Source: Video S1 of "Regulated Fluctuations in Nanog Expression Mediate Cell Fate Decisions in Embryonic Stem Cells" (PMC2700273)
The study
The authors use fluorescent reporters to follow expression of the pluripotency factor Nanog across ES cell populations and in single cells, and compare what they measure with a mathematical model of a small gene network.

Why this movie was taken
To watch individual living cells after sorting. The cells are TNGA mouse ES cells, which carry GFP inserted in the Nanog locus, so green reports Nanog-GFP reporter expression. Cells with GFP at the level of autofluorescence (called low Nanog, LN) were sorted by flow cytometry, plated on gelatin in culture medium, left for a day, then filmed in a Nikon BioStation. Single panel, 20x objective, two channels overlaid (labelled Ch1, Ch2; apparently phase contrast and GFP, not stated). One picture every 30 min; the printed clock runs from 0 to 24 h (rounds 1 to 49 of 101). Scale bar 10 µm. Whether the display brightness is constant between frames is not stated.

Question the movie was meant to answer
Does Nanog-GFP in sorted LN cells change or stay the same over time, and if it changes, in which cells, when, and with any pattern in space or time?

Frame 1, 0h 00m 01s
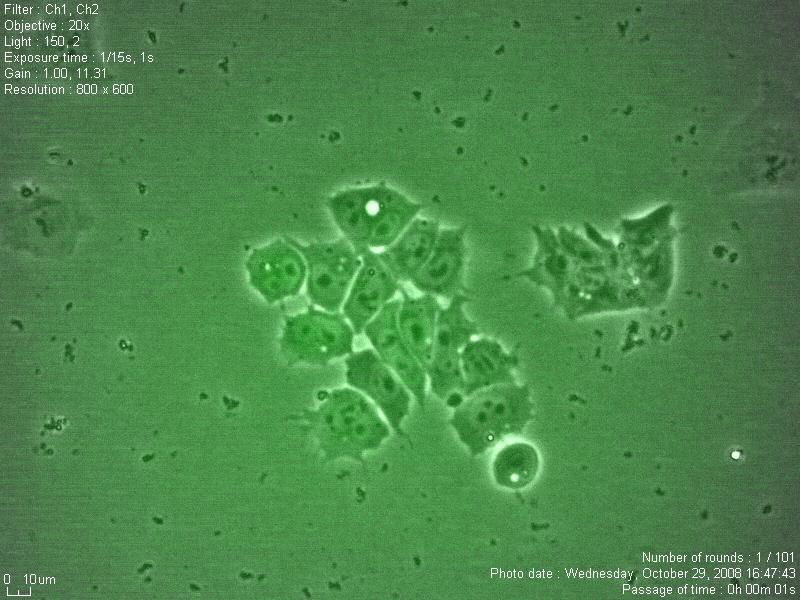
These mouse ES cells sit within a pluripotency network in which Oct4 and Sox2 support Nanog transcription and Nanog helps stabilise self-renewal. Other work shows that Nanog varies widely between ES cells, and that low-Nanog cells can still express Oct4 but differentiate more readily. In TNGA cells, GFP made from the Nanog locus reports that locus's activity rather than Nanog protein. Because GFP is usually long-lived, a rise can reveal renewed expression, while shutdown would show only slowly, through decay and dilution by division. Starting from sorted LN cells, the experiment asks whether the low state is held or left, and whether cells leave it singly or together.

A day after plating, the cells have attached and formed a loose, flat colony of about fifteen, with spread edges, large nuclei and dark nucleoli, beside a tighter cluster. Most show Nanog-GFP hardly above the high background, consistent with the LN sort. Two neighbours on the colony's flank are modestly brighter, and a few central cells perhaps slightly so. They may have begun reactivating the locus since sorting, but unequal autofluorescence or cell thickness could contribute. The rounded cell at the colony's edge may be entering mitosis or detaching; one frame cannot tell.

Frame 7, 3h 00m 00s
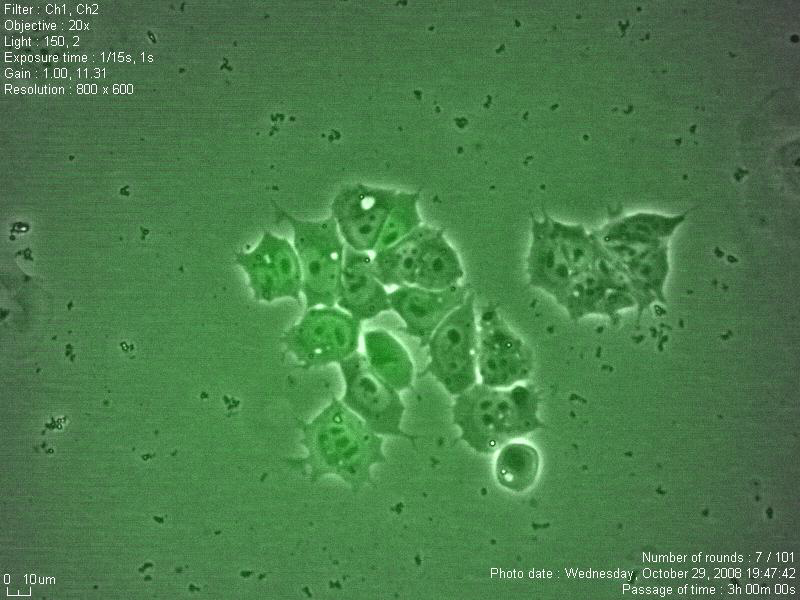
Some of these LN cells are now raising Nanog-GFP while others hold the low state. The two flank cells have brightened, the spread cell just beyond them has joined, and at the colony's top one cell brightens gradually against a dim partner. The colony's far side and the neighbouring cluster remain near background, so a general change in illumination or medium is an unlikely cause. Because cells sharing the same medium and even a border differ, each cell probably reactivates the locus on its own, perhaps through chance fluctuations in the Nanog network. The earlier autofluorescence explanation is weakened for the brightening cells.

A central cell rounds up within the last half hour, and a dark band across it suggests a metaphase plate. Some of its sudden brightness probably comes from thickening, which packs the same GFP into a smaller area. The rounded cell at the edge has stayed round for three hours without dividing, so ordinary mitosis is unlikely; it is more probably poorly attached or dying.

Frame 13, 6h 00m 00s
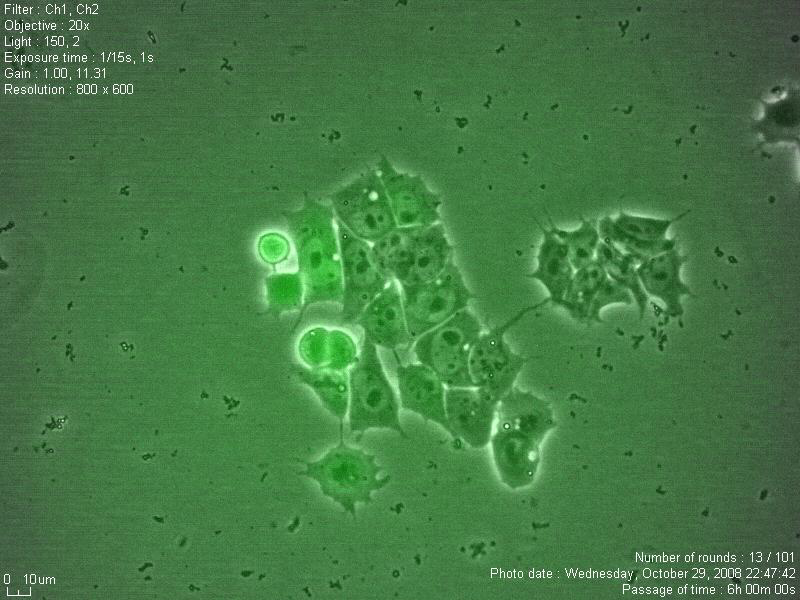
The LN cells are cycling whether or not they reactivate Nanog. All three brighter flank cells divide, one by 4 h and two around 6 h, and a dim cell on the far side also divides at about 6 h, so the low state is not simply arrest. The earlier daughters on the flank spread again and still show Nanog-GFP above their dim neighbours, as expected if the stable reporter is inherited and perhaps still being made. The newest rounded cells look brightest partly because they are thick. The central mitotic cell shows this: its daughters flatten and dim again.

The clearest real gain is in the elongated cell beside the uppermost flank pair, which brightens gradually while staying spread. Reactivation thus remains concentrated on one flank, perhaps through shared ancestry or local signals, while the neighbouring cluster stays low. The rounded edge cell has settled against its neighbour and partly flattened, so my suggestion that it was dying now looks wrong.

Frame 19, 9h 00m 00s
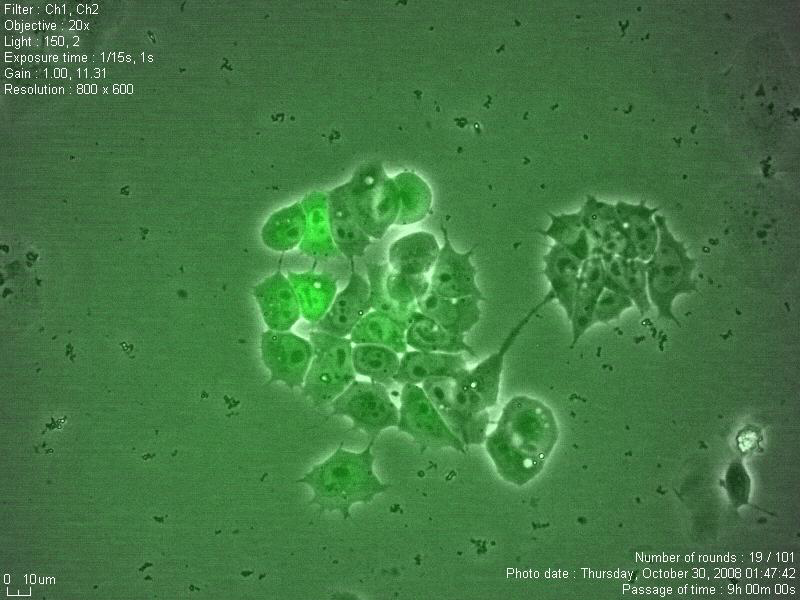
Nanog reactivation is now strongest in one lineage. The elongated flank cell keeps brightening while spread to 7 h, narrows at 7.5 h at about twice its 6 h intensity, and divides by 8 h. Both daughters flatten again yet remain the brightest cells at 9 h, so rounding alone cannot explain their signal. Because the daughters start with similar GFP, their resemblance probably reflects inherited reporter, with continued synthesis possible.

The flank pairs that divided earlier settle at modest Nanog-GFP, and the isolated spread cell shows no clear further rise. Reactivation therefore seems to proceed at different rates even between touching cells, which weakens a uniform local signal but leaves ancestry open. A fainter gain also appears across the rest of the colony: once background is subtracted, about two fifths of its area stands clear at 9 h, against under a third at 6 h.

A far-side cell divides around 7 h. It carries only a faint signal, and its rounded daughters reach barely a quarter of the brightest pair's signal, so neither thickness nor mitosis makes a strong reporter cell. The neighbouring cluster stays almost at background while sharing the medium and illumination, so it is a useful local reference and its low state persists for hours.

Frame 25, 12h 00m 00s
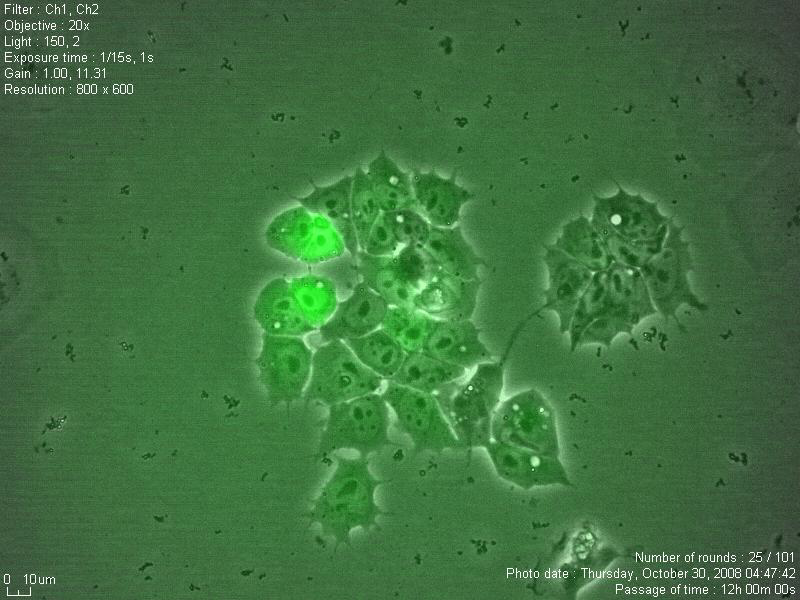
The two daughters of the brightest lineage are still making Nanog-GFP. Without dividing, they raise their summed signal about threefold (upper) and two and a half fold (lower) between 8.5 and 12 h while the bright area also grows. Dilution of inherited GFP cannot produce a rise, and compaction would not enlarge the bright area. The sisters rise together across a gap while the cell pressed against each stays clearly dimmer. An active network state, in which Nanog and its partners sustain transcription, may have passed through mitosis; in another Nanog-GFP line, sisters kept in maintenance medium also resemble each other more than unrelated cells do (PMC5833898). One pair here cannot exclude a shared local influence.

Elsewhere reactivation is weaker but not confined to the flank. A central cell nearly matches the outer flank neighbours, and about half of the remaining colony area is now above background, while the neighbouring cluster barely is. Cells at the colony's top divide and spread by 10 h with low to modest signal.

Near the modest central cell, dim cells bulge into a whorled, refractile mass by 9.5 h. By 11 h this has resolved into a dark round cell and a blebbed one, which leaves a granular body by 12 h, probably through apoptosis. Loss of some low cells could shift population averages, but cannot explain brightening within surviving cells.

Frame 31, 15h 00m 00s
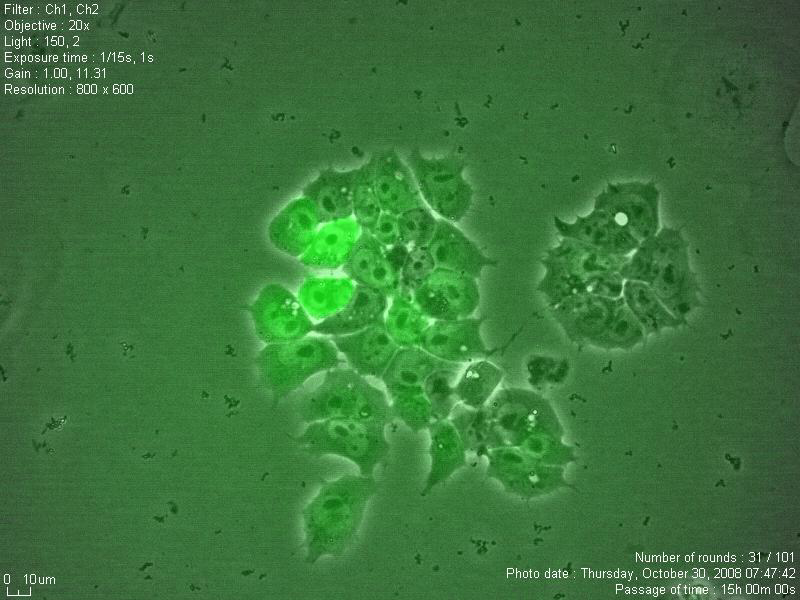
The bright sisters have stopped gaining Nanog-GFP, while weaker reactivation broadens in the cells around them. The lower sister's summed signal levels off after about 12.5 h and the upper one's after about 13 h, neither having divided again. Few parts of the lower sister are saturated, so its plateau probably reflects synthesis balanced by GFP loss, or reduced synthesis, though bleaching could add to it.

The lower outer neighbour brightens by about a third from 14 to 15 h while attached, more than the roughly 15% step in the whole field at 15 h, so a real gain is likely. The spread cell below it rises only slightly, and much of its change at 15 h could be that step. The modest central cell brightens from about 13.5 h, partly through compaction, but keeps a clear signal after flattening. Outside the flank, three fifths of the colony area now stands above background.

Mitosis gives a useful side-by-side comparison: at 14.5 h a rounded cell with moderate Nanog-GFP sits against two dark rounded cells, probably new sisters. Similar rounding with different signal points to real differences in reporter content. By 15 h the moderate cell has probably divided, its apparent daughters still carrying reporter. Cells in the neighbouring cluster also round up, around 12.5 h and again later, and remain dark, so the low state probably persists through division there.

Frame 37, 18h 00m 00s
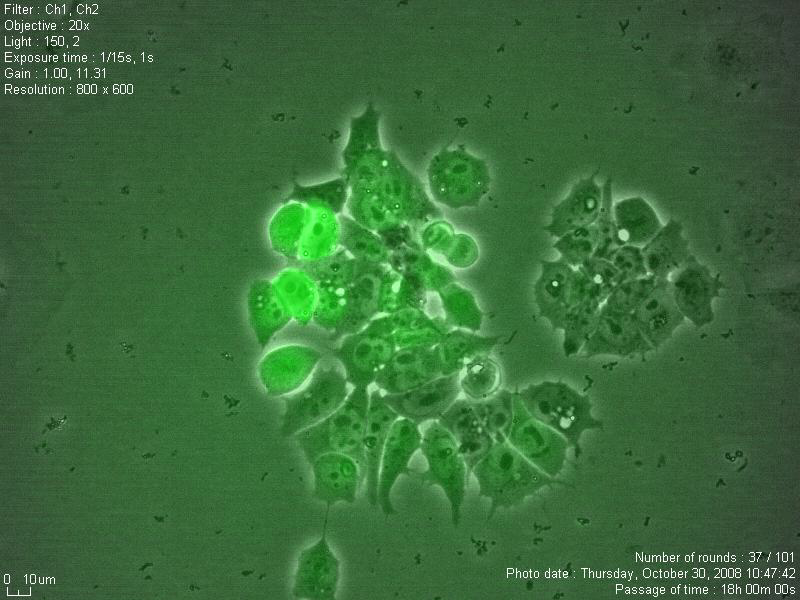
Nanog reactivation is strengthening beyond the brightest pair, both on the flank and in the colony's centre. The bright sisters stay high without dividing. The upper outer neighbour brightens by about half from 15.5 to 17.5 h while the field darkens, so a real gain is likely; it nearly matches its neighbour at 18 h only after becoming compact, which concentrates the reporter. The spread cell lower on the flank also brightens, then contracts by 18 h and may be nearing mitosis.

The modest central cell has kept gaining while spread and rounds at 17 h beside a moderately bright neighbour; both give way to flatter cells by 17.5 h, probably by dividing. A cell between the bright sisters and the colony centre rounds at 16–16.5 h with clear signal. The lower outer neighbour rounds at 16 h and divides by 16.5 h; its daughters flatten and keep visible Nanog-GFP.

The isolated spread cell divides around 16 h, and its daughters settle near their mother's modest level, above the typical colony cell. A fresh rounded pair on the far side at 18 h carries moderate signal, though rounding adds to it. Division thus appears to pass on whatever reporter level exists. The neighbouring cluster stays low. A dark cell at the colony's lower side, already compact at 13 h, remains rounded without dividing, possibly dying or arrested.

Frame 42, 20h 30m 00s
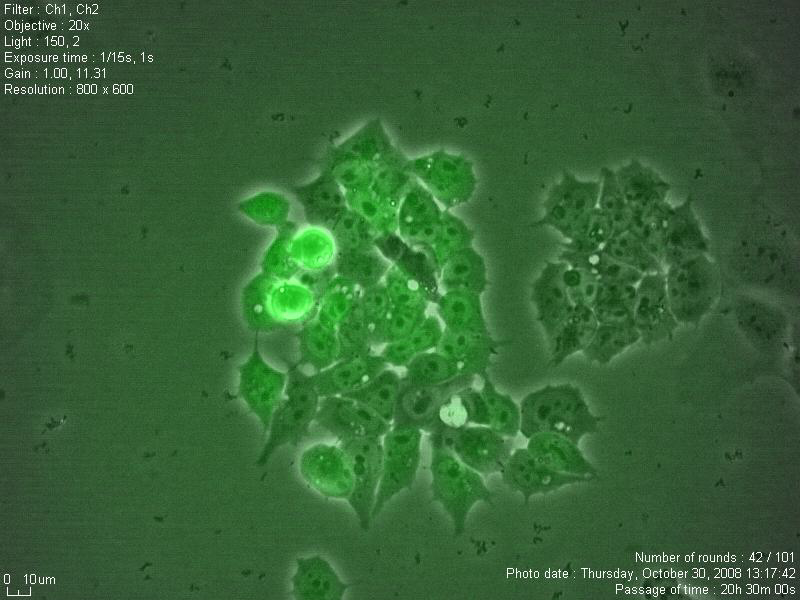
More of the flank's reactivated cells are now dividing, and mitosis sorts lasting reporter gain from the effect of rounding. The upper outer neighbour and the contracted spread cell below have both divided by 18.5 h. Their daughters flatten, two becoming spindle-shaped at the colony margin, and keep Nanog-GFP near the level the mothers had while still spread. Compaction thus added much of the mothers' final brightness, but the gain made earlier is inherited.

The bright sisters, about 12 h after their own birth, round up almost together by 20–20.5 h, probably entering mitosis. Their timing fits a shared birth and the 11–14 h cycle reported for ES cells in serum with LIF (PMC6541595). They remain clearly the strongest reporters, but their measured signal falls as they round; light scattered at their edges and saturation make that fall hard to read.

Other cells divide with very different reporter loads. A central pair is dark when rounded at 18.5 h, whereas cells rounding nearby at 19.5 h, and a pair on the lower far side at 19 h, carry moderate signal. The neighbouring cluster stays low. Near the colony's lower side, a rounded refractile cell collapses into a lobed body by 18.5 h, probably through apoptosis; its brightness is scattered light rather than Nanog-GFP.

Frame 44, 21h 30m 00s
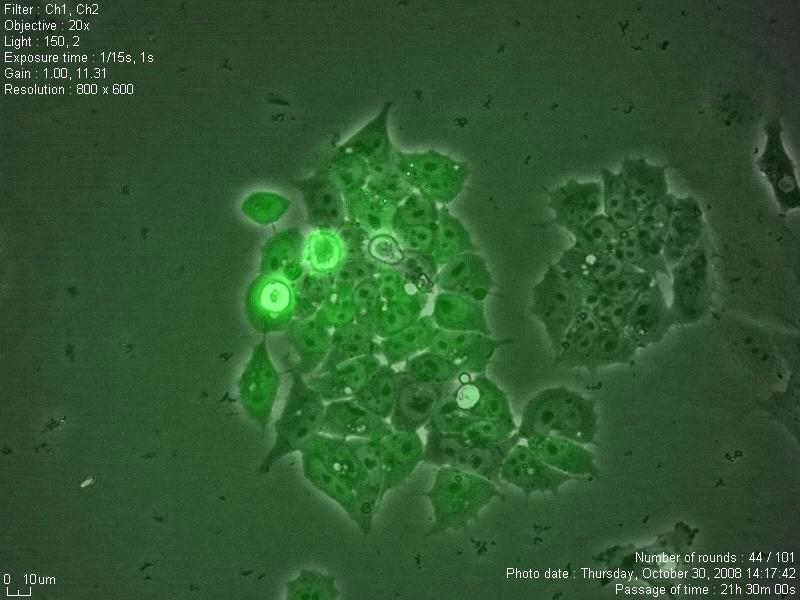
The two strongest Nanog-GFP sisters have stalled in a rounded state. About an hour after both were round, neither shows a furrow or daughters. The lower one has shrunk into a refractile disc with a surrounding glow, as if lifting above the cells beneath, and the upper has a ragged rim. My reading of mitotic entry at 20.5 h is therefore less secure: delayed mitosis, detachment or early death are all possible. Their intense signal now says little about new transcription, because thickness and scattered light add to it.

Cell shape also explains a change at the colony's lower margin, where a rounded, moderately bright cell flattens by 21 h without a clear division and dims toward its neighbours. The spindle-shaped flank cells keep a modest reporter level while spread.

A dark, granular central cell gives way to a refractile ring and debris by 21.5 h, probably through death, so losses include low cells. The neighbouring cluster stays low.

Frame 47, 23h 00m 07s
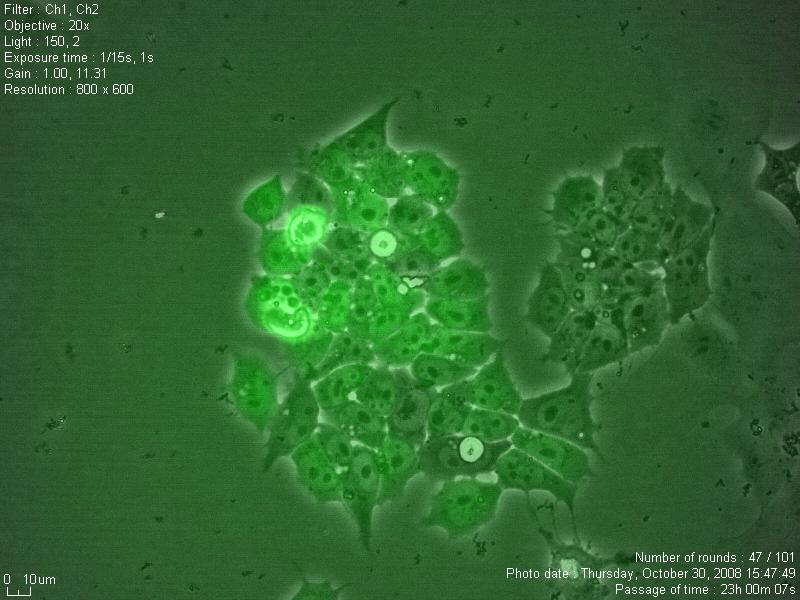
The two strongest Nanog-GFP cells still have not divided clearly, but their fates are separating. The upper sister remains a ragged, rounded cell, while the refractile disc at the lower one becomes lobed by 22 h and by 23 h a bright crescent lies beside a flatter bright area containing several dark round bodies. That could be partial reattachment after a delayed or failed division, blebbing, or signal overlying a neighbour; normal cytokinesis is not established. Because the lower cell is not simply shrinking further, early death is less certain than its appearance at 21.5 h suggested. Much of its reporter is still there, but thickness still prevents reading locus activity from it.

The spindle-shaped flank cells broaden and keep modest Nanog-GFP, so inherited reporter persists after spreading. Across the rest of the colony the reporter is probably still rising: background-subtracted signal already increases by 22.5 h, before the whole field brightens at 23 h, and well over two thirds of the area now stands above background. The step at 23 h itself is not evidence of reactivation. Most of the neighbouring cluster stays within a few percent of background through both changes, so light alone does not create the colony's signal. Two pale refractile bodies, one shifting across the colony's lower cells, are probably dead cells resting on living ones.

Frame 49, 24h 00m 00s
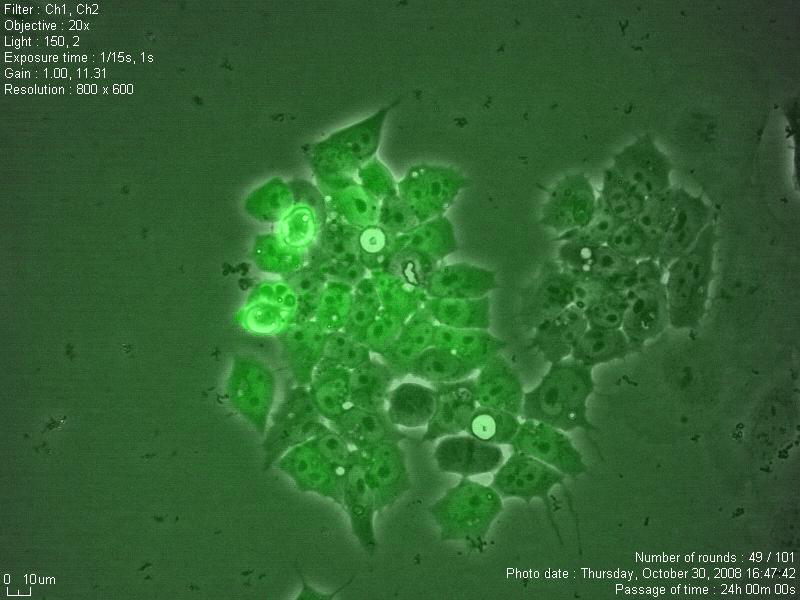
Two LN cells enter mitosis in the colony's lower half while reporting almost no Nanog-GFP, the clearest sign yet that the low state can persist alongside proliferation. Both were already dark when spread. Between 23.5 and 24 h one rounds up fully, and the other contracts into an oval with a dark band across it, probably a metaphase plate. Thickening should concentrate any reporter, yet both measure close to background. Moderately bright cells lie nearby in the same medium, which again favours cell-by-cell differences over a shared signal. These dark cells are now a minority: the field has dimmed slightly since 23 h, yet roughly seven tenths of the main colony outside the flank still stands above background.

The two strongest cells keep changing shape without dividing. The lower forms a disc again beside the area with dark round bodies, possibly vacuoles, and the upper becomes oval; damage or failed division both remain possible.

One cell at the neighbouring cluster's edge has roughly doubled its signal since about 22 h and stays several times brighter than most of its partners. It may be a weak, late reactivation, though compaction could contribute.

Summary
Nanog transcription in mouse ES cells depends on a network that includes Oct4 and Sox2. In other work low-Nanog cells keep Oct4 and Sox2 and can return to a high state (PMC3602340), so a low cell need not have left pluripotency for good. Here, sorted LN cells begin near background at 0 h, except for two modestly brighter flank cells. By 3 h some flank cells gain Nanog-GFP. One elongated cell, initially dimmer than those two, rises about fourfold by 6 h while spread and divides by 8 h; its daughters add two and a half to threefold more by 12 h, then level off from about 12.5–13 h. A weaker gain spreads through the main colony: outside this flank the area clearly above background grows from about one tenth at 0 h to half at 12 h and roughly seven tenths at 24 h. Central and outer flank cells divide between about 16 and 18.5 h and later cells keep reporter. Low cells also proliferate, and two very dark cells are rounding or in probable mitosis at 24 h. The colony grows from about fifteen cells to roughly forty-five despite several probable deaths. The bright sisters round at 20–20.5 h and do not clearly divide. GFP in TNGA cells shows no decay over 6 h, whereas Nanog's half-life is about 2.3 h (PMC3602340), so the reporter accumulates and the timing of Nanog protein itself remains unseen.

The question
Partly answered. Nanog-GFP changes in many LN cells, so the low state can be left. The clearest evidence is the elongated cell and its daughters, which gain signal from 0 to 12 h. Some cells stay low through 24 h, including nearly all of the neighbouring cluster, which shares the medium and light. Reactivation is gradual, unequal and asynchronous: strongest on one flank and in one lineage, then modest through most of the main colony, wider than a flank-only pattern. The field darkens over the film, but the colony's gain remains after local background is removed and is absent from most of the cluster. With two groups, overlaid channels, possible saturation and no high-Nanog control, the movie cannot give switching rates or separate chance from ancestry or local signals.

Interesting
1. The bright sisters rise together though separated by a gap. An active Nanog-locus state may be inherited through mitosis; alternatively, inherited GFP or a shared position makes them alike. Their threefold gain needs new synthesis, so inherited GFP alone is not enough. In other work sisters in maintenance medium have more similar Nanog-GFP than unrelated cells (PMC5833898), yet the companion movie of cells sorted between the low and high states is described as showing two sisters going opposite ways. The joint rise is fairly certain, its cause is not. Compare many sister pairs with unrelated neighbours using a short-lived reporter.

2. Those sisters round about 12 h after birth and then stall without clear division for at least 3.5 h. Mitotic arrest, failed cytokinesis or light damage could explain this. The stall is clear, but a link to high Nanog-GFP is speculative with one pair. Add a histone marker, vary light exposure and track many high and low cells.

3. By 24 h the typical main-colony cell carries several times more reporter than the typical cell in the neighbouring cluster. The groups may differ in ancestry, density or commitment to differentiation. I am fairly sure of the contrast, less so of the cause. Barcode founders, measure unsaturated GFP, then stain for Nanog, Oct4 and differentiation markers.

